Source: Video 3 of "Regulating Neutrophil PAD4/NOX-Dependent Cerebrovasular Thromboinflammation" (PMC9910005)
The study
The authors use fluorescence intravital microscopy of brain microvessels in living, anaesthetised control (C57BL/6) and sickle cell transgenic mice (STM, Townes), together with assays on human neutrophils, to study the roles of the enzymes PAD4 and NADPH oxidase (NOX) in cerebral microvascular thrombosis.

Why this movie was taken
It is an example of the light/dye injury model in a cerebral arteriole of an STM mouse, seen through an open craniotomy. FITC-dextran (150 kDa) circulates in the blood; its fluorescence (white on black) marks the plasma inside vessels. Platelets and other blood cells carry no label of their own. About 100 µm of vessel length is exposed to continuous fluorescein excitation light, which both excites the dye and causes the injury. Single panel; no scale bar. Any drug or vehicle given to this animal is not stated. A second, oblique bright structure below the main one is not identified. The printed timer runs from 0 to about 13 min 31 s; the clock reads 09:42:06 to 09:55:37.

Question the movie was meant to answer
What happens inside the illuminated arteriole and to its blood flow during light exposure, where and when?

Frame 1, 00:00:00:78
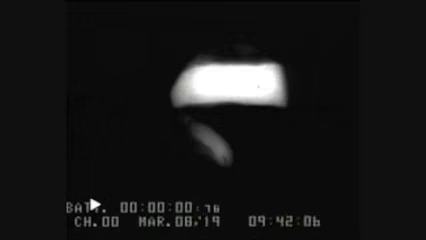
The arteriole carries blood to the brain surface through a tube of endothelium wrapped in smooth muscle, and at this moment its lumen is open. FITC-dextran plasma fills it from wall to wall, with smooth edges and no dark mass of cells against the wall. The vessel's abrupt ends are the limits of the roughly 100 µm illuminated stretch, not blockages.

Healthy endothelium keeps platelets quiet with nitric oxide, prostacyclin and a non-adhesive surface, while fast flow sweeps activated factors away. Excited fluorescein undermines this: in this type of model it generates reactive oxygen species that injure the endothelium, so platelets stick and aggregate. In sickle mice, haemolysis, sticky red cells and primed neutrophils probably lower the threshold; the study asks how far PAD4 and NOX contribute. Unlabelled cells can appear only where they displace plasma, so a thrombus should show as a dark, growing gap.

Injury has only just begun, at under one second, and no thrombus is evident. The plasma signal saturates centrally, however, so a thin layer of adherent platelets could be hidden, and the one tiny dark speck cannot be identified. A still frame cannot show flow. The dimmer oblique structure also contains dye and is probably a neighbouring vessel, partly lit or out of focus.

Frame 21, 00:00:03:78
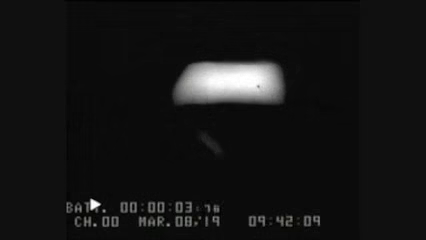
The arteriole stays open through these first three seconds, and no thrombus is visible. Its lumen keeps nearly the same width, and FITC-dextran plasma still reaches both walls. The central saturation has largely cleared, so the inside can be read better than before: no dark mass of cells displaces the plasma, although a thin platelet layer would still be missed.

Plasma fluorescence falls steadily in both the arteriole and the oblique structure, which nearly disappears. A shared drop this fast is probably a change in camera gain or illumination; bleaching may add to it, but flowing blood should keep bringing in fresh dye. It is therefore not evidence that the arteriole is narrowing or that the second vessel has lost perfusion.

The tiny dark speck stays in place and only gains contrast, so it is not a cell carried by the flow; it could be an optical spot or something stationary. Endothelial oxidative injury may be starting, but at this stage it has no visible consequence.

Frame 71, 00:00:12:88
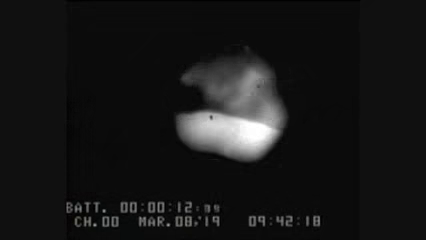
The arteriole stays open to about 11 seconds, with FITC-dextran plasma reaching both smooth walls and no dark platelet mass displacing it. Plasma brightness in the arteriole and the oblique vessel rises and falls together, so the earlier dimming was not progressive and says nothing about perfusion.

By 12.9 seconds a different stretch of tissue probably lies under the same illuminated window: a bright, plasma-filled vessel sits lower, beside a hazy, mottled dye signal. A wall cannot remodel this far in under two seconds, so I favour movement of the brain or stage, or refocusing. The haze could be out-of-focus vessels or dye outside the vessel; a leak or bleed is possible but not shown, and whether this is the same arteriole is uncertain.

The first speck keeps its position across this shift, so it is an optical spot, not a cell; the second may be another. No thrombus is recognisable yet.

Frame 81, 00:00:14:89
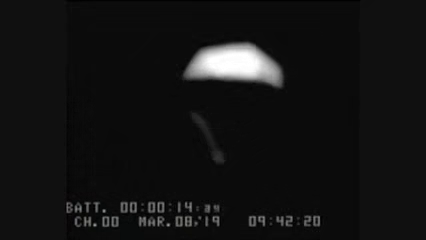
The arteriole is still carrying dye-filled plasma at 14.9 seconds, and nothing in this interval looks like a response to injury. The bright vessel jumps to the opposite side of the lit window and the slim oblique vessel returns beneath it, which no wall or thrombus could do in two seconds. The tissue was therefore most likely moved or re-aimed, probably bringing back the original arteriole. Its angular upper edge is probably the border of the light field, so its width here cannot be read as constriction or dilation.

The lower wall is smooth, and the tissue beyond it is dark, so FITC-dextran is not visibly leaking on that side. The earlier haze is gone from view, but it may simply lie outside the light, so its cause stays open.

No dark platelet mass indents the plasma, although saturation could hide a thin layer. If the view moved, the light dose has been spread over different segments, so injury timing here is uncertain.

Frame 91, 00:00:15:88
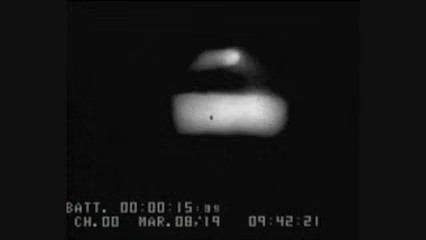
The illuminated vessel is still open and plasma-filled, with no visible thrombus. Within one second the lit tissue has shifted again: the wide vessel now lies mid-window with both smooth walls exposed, and the oblique vessel is no longer in view. No vessel relocates this fast, so the operator was probably still choosing a segment, and the oblique vessel's absence does not mean it lost flow.

FITC-dextran fills the lumen with little saturation, so a sizeable platelet mass would show as a dark gap, and none does. A second plasma-filled profile lies alongside, with one brighter end and a faint curve of dye toward the main vessel. It is probably a neighbour or branch bending through the focal plane, where a longer column of plasma looks brighter. That makes out-of-focus vessels more likely than leakage for the earlier haze, if this is the same region.

The dark speck reappears only against bright plasma, as an optical spot would. With the view still moving, sustained injury of one segment has probably not begun.

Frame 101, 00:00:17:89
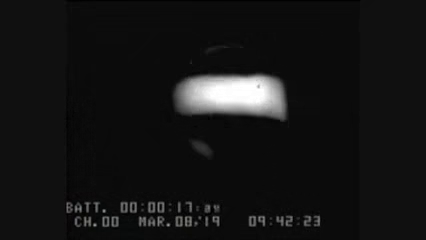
The arteriole is still open at 17.9 seconds, and FITC-dextran plasma fills it to smooth walls with no dark platelet mass visible. Its width is close to that of the vessel seen two seconds ago, so nothing suggests constriction, although this may be a different segment and the saturated centre could hide a thin adherent layer.

The neighbouring profile with the bright end is gone and the slim oblique vessel is back, dimly filled with plasma. Two vessels could not clot and reperfuse in opposite directions that quickly while the main vessel also shifts sideways. The tissue was most likely re-aimed again, probably back to the original arteriole and its oblique neighbour. The faint arc left where the lost profile's edge lay is probably compression residue, not leaked dye.

The dark speck now shows at another site, while the previous site lies at or beyond the plasma's edge. That fits two fixed optical spots, though one frame cannot exclude a cell. Photochemical injury, if begun, remains invisible.

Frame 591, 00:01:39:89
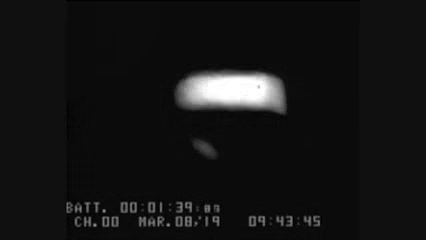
The arteriole still carries dye-filled plasma after about 80 seconds of sustained light, and its walls show no convincing response to injury yet. The same segment, with its oblique neighbour, stays under the light throughout, so sustained photochemical injury probably dates from about 18 seconds.

A greyer rim borders the bright plasma in some frames and not in others throughout this stretch, and it is no wider near 1:39 than near 0:20. Platelets and leukocytes coating injured endothelium would be expected to displace more plasma with time, whereas this rim comes and goes within seconds along both walls as the edges blur and sharpen. Small movements of the brain through the focal plane explain it better. The plasma column narrows by only a few per cent, too little to claim constriction.

Hazy dye patches flicker beside the wall away from the oblique vessel from about 40 seconds and are gone by 70; such rapid clearance argues against substantial leakage and fits out-of-focus branches. No discrete thrombus or blockage is visible, and flow itself cannot be judged.

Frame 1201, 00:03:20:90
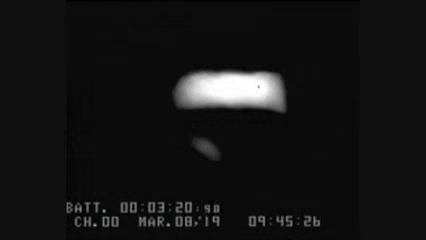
The arteriole remains open after about three minutes of sustained light, with no discrete thrombus in its lumen. Grey rims keep coming and going along both walls together as the edges blur and sharpen, without thickening, so they still look like focus changes rather than adherent cells.

The plasma column does narrow a little: in the sharper frames it is about 6% narrower mid-segment at 3:20 than at 0:20, and about 10% narrower toward the end farther from the oblique vessel. Mild arteriolar constriction, a thin layer of adherent cells or slow depth drift could each do this, and the change is close to the limit of what can be resolved. No spreading haze suggests leakage. The margin away from the oblique vessel is faintly scalloped at 3:20; this could be early platelet deposits, but it is too small to call.

Endothelial oxidative injury is probably accumulating, while any adhesion is still thin or transient. Dye filling alone cannot show whether flow has slowed.

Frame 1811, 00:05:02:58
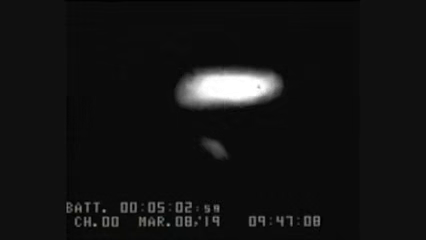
The arteriole now shows its first convincing thrombus formation, after roughly three and a half minutes of sustained light, and the first aggregates do not stay put. FITC-dextran plasma is lost locally along the wall facing the oblique vessel: a dark notch appears near the end farther from that vessel at about 3:54, deepens to 4:02 and has largely cleared by 4:08. From about 4:28 a second, grey-edged indentation grows mid-segment on the same wall and shifts toward that same end at roughly 1 to 2 µm per second, judged from the 100 µm lit length. By 4:59 it has become a wedge across the corner of the lit segment, and by 5:05 the wedge is much smaller.

The opposite wall stays nearly straight, so defocus alone is a poor explanation. Platelets, perhaps with leukocytes and red cells, are probably aggregating on injured endothelium, and loosely held aggregates are probably dragged along the wall by the blood and carried out of the lit segment. That makes the end they leave by the likely downstream end. Successive new deposits could mimic movement, however, and the fate of the material beyond the light is not seen. Blur near 5:02 makes both margins look grey. The lumen remains open, and flow speed cannot be judged.

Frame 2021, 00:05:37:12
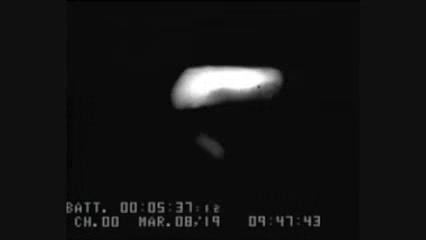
The arteriole is now building a clear mural thrombus on the wall facing the oblique vessel. At 5:08 a grey wedge again displaces FITC-dextran plasma at the end where the last aggregate left view. Over about 30 seconds the deposit extends back along that wall toward the other end, against the direction in which the aggregates moved, and covers roughly half of the lit length. It is lumpy by 5:32, and at 5:37 it forms a more continuous layer filling roughly a third of the visible width over much of the segment.

The opposite wall stays straight and the injured wall's outline remains faintly visible beyond the deposit, so cells filling the lumen explain this better than constriction or defocus. Its greyness probably reflects plasma between, above or below the cells. Adherent platelets are probably recruiting others through ADP, thromboxane and thrombin; neutrophils and sickle red cells may join, but none can be identified.

Unlike the earlier aggregates, this layer is not cleared in this interval, so it probably holds the wall more firmly, perhaps because residual platelets had already primed it. A wide plasma channel remains, so the arteriole is narrowed, not occluded; flow speed remains unreadable.

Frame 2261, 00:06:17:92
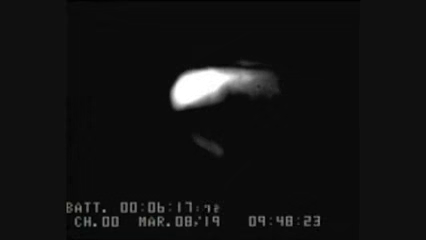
The thrombus now goes from narrowing the arteriole to nearly filling it at the end where it first formed. By 5:50 the wall deposit has thickened into a dark mound taking up about half the width mid-segment, while a bright plasma channel still passes along the opposite wall. From 5:58 that channel dims beyond the mound, and by 6:11 bright FITC-dextran plasma tapers to a point, leaving the end grey across its width.

The other end brightens and the oblique vessel stays filled, so a global loss of light or dye cannot explain this. Platelets, probably with trapped red cells and leukocytes, are likely packing the lumen; stagnant dye bleaching without replacement could add to the dimming. The mound's darkness suggests tighter packing than before, though local constriction could contribute.

Mottled grey plasma still reaches the end at 6:17, so complete occlusion is unproven, and flow is probably reduced but unmeasured. The faint streak beyond the opposite wall could be a neighbouring vessel or slight leakage.

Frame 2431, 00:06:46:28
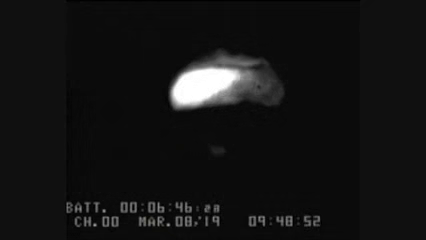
The thrombus now appears to span the arteriole's lumen, at least briefly. At 6:22 a dimming plasma stream still passes the mound along the opposite wall; after a brief defocus, from 6:30 to 6:41, bright FITC-dextran plasma stops at a blunt front mid-segment, with only mottled grey beyond. Packed platelets, probably with trapped red cells and leukocytes, would exclude plasma this way. By 6:46 the bright column slants past that front again along the opposite wall, so the plug probably deforms or partly reopens. Flow direction and speed remain unreadable from the dye alone.

At about 6:35 the far lumen and a dye streak outside the opposite wall roughly double in brightness within two seconds, while the mound begins to show grey and a remnant of the nearly lost oblique vessel reappears. Such a shared step is probably a change in illumination, gain or focus. It is therefore weak evidence that the aggregate has loosened, although dye now seen through the mound shows that it is not solid throughout its depth.

The haze outside the wall, separated from the lumen by a dark line that is probably the vessel wall, could be a neighbouring vessel or escaped dye; its sudden broadening belongs to the same step, so leakage is not shown. The oblique vessel dims from about 6:20, by lost perfusion or a depth shift.

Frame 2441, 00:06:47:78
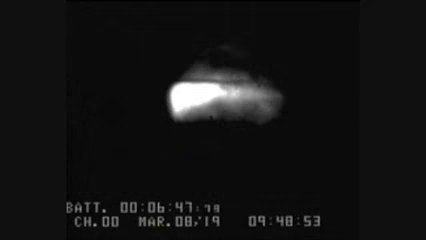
The thrombus still obstructs most of the arteriole, but a narrow path of plasma probably remains along the wall opposite the original deposit. There, the bright FITC-dextran column tapers to a point and continues as a dim streak toward the far end, which supports a deformable or leaky plug. It does not show that blood is moving.

Grey aggregate now borders the wedge almost to its wide end. Platelets, probably with trapped blood cells, may be extending along the injured wall, but most of this 1.5-second change is probably movement: the whole vessel shifts sideways while the optical spot stays fixed. The oblique vessel could have left the light the same way, so its absence is not evidence of lost perfusion.

The dye haze outside the opposite wall shifts with the arteriole, still separated by a dark line. It therefore belongs to the tissue rather than the optics, although leakage and an out-of-focus neighbouring vessel both remain possible.

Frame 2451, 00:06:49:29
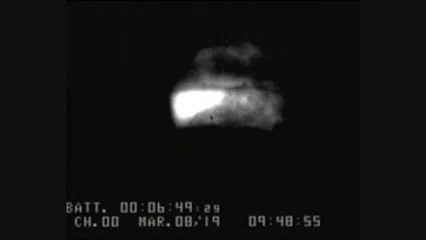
The thrombus now again appears to span the arteriole's lumen. Bright FITC-dextran plasma ends at a steep front against the wall opposite the original deposit, and the streak that continued past it at 6:47 has broken into mottled grey across the full width. Packed platelets with trapped red cells and leukocytes probably make up this mass, with small plasma pockets between them. The wedge has barely changed length, so in 1.5 seconds the plug has more likely come into sharper focus than grown, and a thin plasma path or slow seepage could persist.

The arteriole shifts sideways again while the optical spot stays fixed, bringing tissue beyond the opposite wall into view. There, a faint trace at 6:47 becomes a curved, dye-filled band joining the haze. Its tube-like arch favours a looping neighbour or branch. A plasma-filled profile lay at about the same distance from the arteriole, roughly 50 µm, at 0:15, before sustained light, so this is probably the same vessel returning to view. The dark line is now only partial, however, so some escaped dye remains possible.

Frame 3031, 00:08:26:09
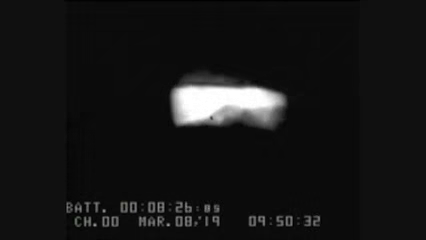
The thrombus fails to seal the arteriole permanently: the lumen reopens, nearly blocks again, then reopens. At 7:05 bright FITC-dextran plasma reaches the far end along the wall opposite the deposit. By 7:22 it stops short again, with grey filling the full width beyond. Through 8:10 the front edges forward, and from 8:16 plasma again threads to the far end. At 8:26 a broad channel runs through: within about 1.5 seconds plasma brightens along the wall deposit and at the far end, while the haze outside brightens only slightly and the opposite end of the lumen dims. Stronger illumination alone is therefore unlikely; fresh plasma has probably replaced bleached, stagnant dye, implying some flow.

The mound on the originally injured wall is not fixed. Between about 7:40 and 8:16 its crest creeps roughly 15 µm toward the far end, the same direction as the first aggregates, and at 8:26 bright plasma begins to replace its other flank. Pressure is probably pushing a loosely attached mass of platelets and trapped blood cells along the wall; no detached embolus is visible, and relaxation of a constriction could help.

The arched band fades by 7:37 and the adjoining haze dims steadily without spreading, arguing against ongoing leakage, though drift or focus could contribute.

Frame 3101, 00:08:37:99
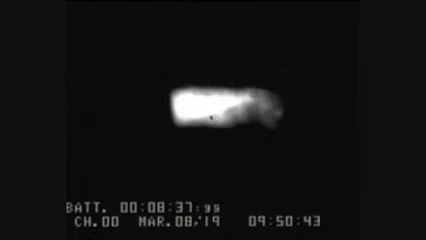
The thrombus closes the arteriole again, so the broad reopening at 8:26 lasted only seconds, and it does so by moving. By 8:28 bright FITC-dextran plasma fills the part of the injured wall where the mound's flank had lain, and the edge of the deposit now stands roughly 25 µm nearer the far end. Beyond it the grey mass steepens, the channel along the opposite wall dims at 8:29, and by 8:32 bright plasma ends in a wedge, with mottled grey beyond. A loosened aggregate of platelets, probably with trapped red cells, has most likely been pushed along the wall and lodged in the far third of the segment. Fresh accretion or arteriolar spasm could help, but neither explains why plasma returns at the old site as it disappears at the new one.

The blockage then holds to 8:38 while the far end darkens and the other end stays bright. Tighter packing, or stagnant dye bleaching without replacement, would do this; either suggests poor throughflow, although grey plasma persists and a thin leak is possible.

The haze outside the opposite wall vanishes by 8:31 as that margin softens. It was already fading, and a focus or depth shift off a neighbouring vessel fits better than leaked dye.

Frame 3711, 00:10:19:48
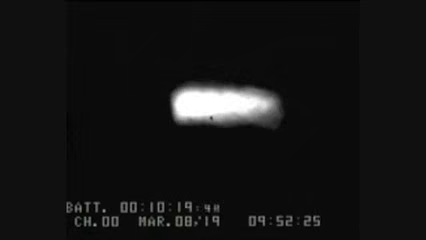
The thrombus first seals the arteriole more completely, then gives way slowly. By 8:55 bright FITC-dextran plasma ends at a steep front mid-segment, with dimmer, mottled grey beyond across the whole lumen, as expected if platelets and trapped blood cells pack it and stagnant dye bleaches. The far end is darkest from about 9:00 to 9:20. From about 9:25 it brightens, the front advances in a rounded taper, and by 10:19 bright plasma nearly reaches the far end.

This reopening takes about a minute, unlike the closure within seconds near 8:30. The front advances toward the same end as the earlier aggregates, so pressure is probably compressing, eroding or pushing the plug along, with fresh plasma replacing bleached dye; a relaxing spasm could help. No detached embolus is visible, and flow remains unmeasured. Defocus softens the front, but alone should not carry it so far.

Grey still lines the originally injured wall, thickest at the far end, so residual thrombus probably remains, although no discrete mound can be made out.

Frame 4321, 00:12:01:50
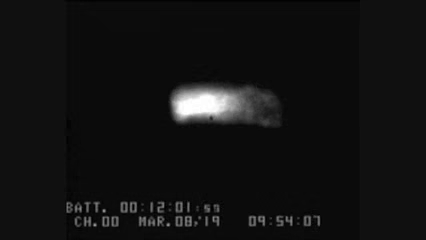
The arteriole first reaches its fullest reopening since the thrombus spanned it, then blocks again as deposits rebuild on both walls. FITC-dextran plasma reaches the far end through a partly open lumen from 10:19, and between about 11:13 and 11:28 the far end brightens to its highest level since 5:00, while the other end dims within three seconds. Early in the recording, with the lumen clear, the two ends were similarly bright, so this probably marks a short return of throughflow, although automatic camera gain could shape the contrast.

Even then thrombus is present. A grey strip lines the originally injured wall mid-segment from about 11:14, and from about 11:19 grey material also borders the opposite wall near the far end. By 11:45 the layer on the injured wall has thickened and lengthened toward the bright end, pinching plasma into a slanting channel. By 12:01 bright plasma fades out mid-segment, with dark, mottled grey across the lumen beyond.

The vessel's outline barely changes, so filling by platelets and trapped blood cells explains this better than spasm. Residual thrombus and injured endothelium probably seeded the regrowth. Stagnant dye bleaching probably deepens the far end's darkness, suggesting poor throughflow, but a slow leak remains possible.

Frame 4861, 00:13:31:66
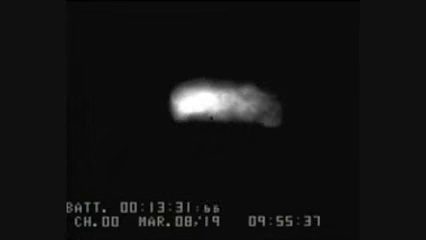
The thrombus lets plasma through once more, then blocks the arteriole again, and the recording ends without stable reopening. At 12:31 the bright FITC-dextran column runs past mid-segment as a narrowing channel with a small bright pocket at its tip, between grey material on both walls, so plasma probably threads a loose, porous plug. By 12:46 the column stops short again, and it retreats further to mid-segment by 13:16, in focus, with mottled grey filling the lumen beyond. Platelets with trapped blood cells are probably repacking, while stagnant dye bleaches at the far end.

At 13:31 the grey middle brightens slightly but the far end stays dark, so slow seepage is possible and complete, permanent occlusion unproven. Overall, deposits start after about three and a half minutes of sustained light, span the lumen by about 6:32, then block and partly clear repeatedly. Injured endothelium probably keeps reseeding them, but neither PAD4 nor NOX involvement is visible here.

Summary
A healthy arteriole stays open because its endothelium keeps platelets quiet and flow sweeps activated factors away. In this model, excited fluorescein is known to generate reactive oxygen species that injure the endothelium, so platelets adhere and recruit more. Here cells show only where they displace FITC-dextran plasma.

The arteriole starts open (0:00). The lit tissue shifts between about 11 and 18 s, then one segment probably stays under the light. By 3:20 the plasma column is some 6–10% narrower, without a discrete deposit. From 3:54 aggregates indent the wall facing the oblique vessel; one travels along it at 1–2 µm per second from about 4:28 and has largely left the lit segment by 5:05. A lasting mural thrombus then extends back along that wall, fills about a third of the visible width by 5:37, and grey material spans the lumen by 6:32. The vessel then alternates: plasma passes at 7:05 and from 8:16 to 8:29, is blocked by 8:32 when the mass shifts along the wall, returns slowly after 9:25, runs through most fully at 11:13–11:28, and is blocked by 12:01. After a brief passage at 12:31 the far end darkens again and stays dark to 13:31. Aggregated platelets with trapped red cells and leukocytes are the probable material.

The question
The movie answers this partly. It clearly shows that a thrombus forms inside the illuminated arteriole: plasma fills the lumen at 0:17, a deposit lines one wall at 5:37, and a mound with an open channel beside it is present at 8:26. Visible aggregates begin after roughly three and a half minutes of sustained light, and bright plasma first stops mid-segment at about 6:30–6:41. At 13:31 mottled grey fills the far part.

The effect on blood flow is inferred. Aggregates and the plasma front move toward the far end, so that end is probably downstream; returning bright plasma suggests throughflow and the darkening end suggests stagnation, but no speed can be read. The video's caption describes complete cessation of flow; the frames fit that at the end but cannot prove it. Related work with this model lit the vessel until flow ceased, at 15.1 ± 1.2 min in STM arterioles against 33.2 ± 1.8 min in non-STM (PMC7697101). Cell types and the roles of PAD4 and NOX are not visible.

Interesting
1. Aggregates travel along the wall and leave, and the plug repeatedly clears and returns. This points to weakly attached, embolising platelets on a lasting thrombogenic base, though intermittent spasm could add to it. The control arteriole movie shows many similar travelling aggregates over about 21 minutes, so travel itself is not peculiar to sickle mice. I am fairly sure of the cycling, moderately sure of the travel. Labelled platelets and fibrin, a smooth-muscle wall marker and flow tracking would test it.

2. The first deposits form on one wall, while the opposite wall stays nearly straight at 5:37. Local shear, a nearby branch or uneven light could favour that site. I am moderately sure of the asymmetry, though one focal plane may hide other deposits. Flow mapping, depth imaging and shifting the lit window would test it.

3. Closure near 8:30 takes seconds, whereas the next reopening takes about a minute. Plasma returns at the mound's old site just as it is lost farther along, so a loosened mass has probably slid and lodged, with slow erosion or compression reopening the lumen. Confidence is moderate for the slide and low for the rest: this is one pair of events. Fast platelet imaging and embolus counts downstream would help.

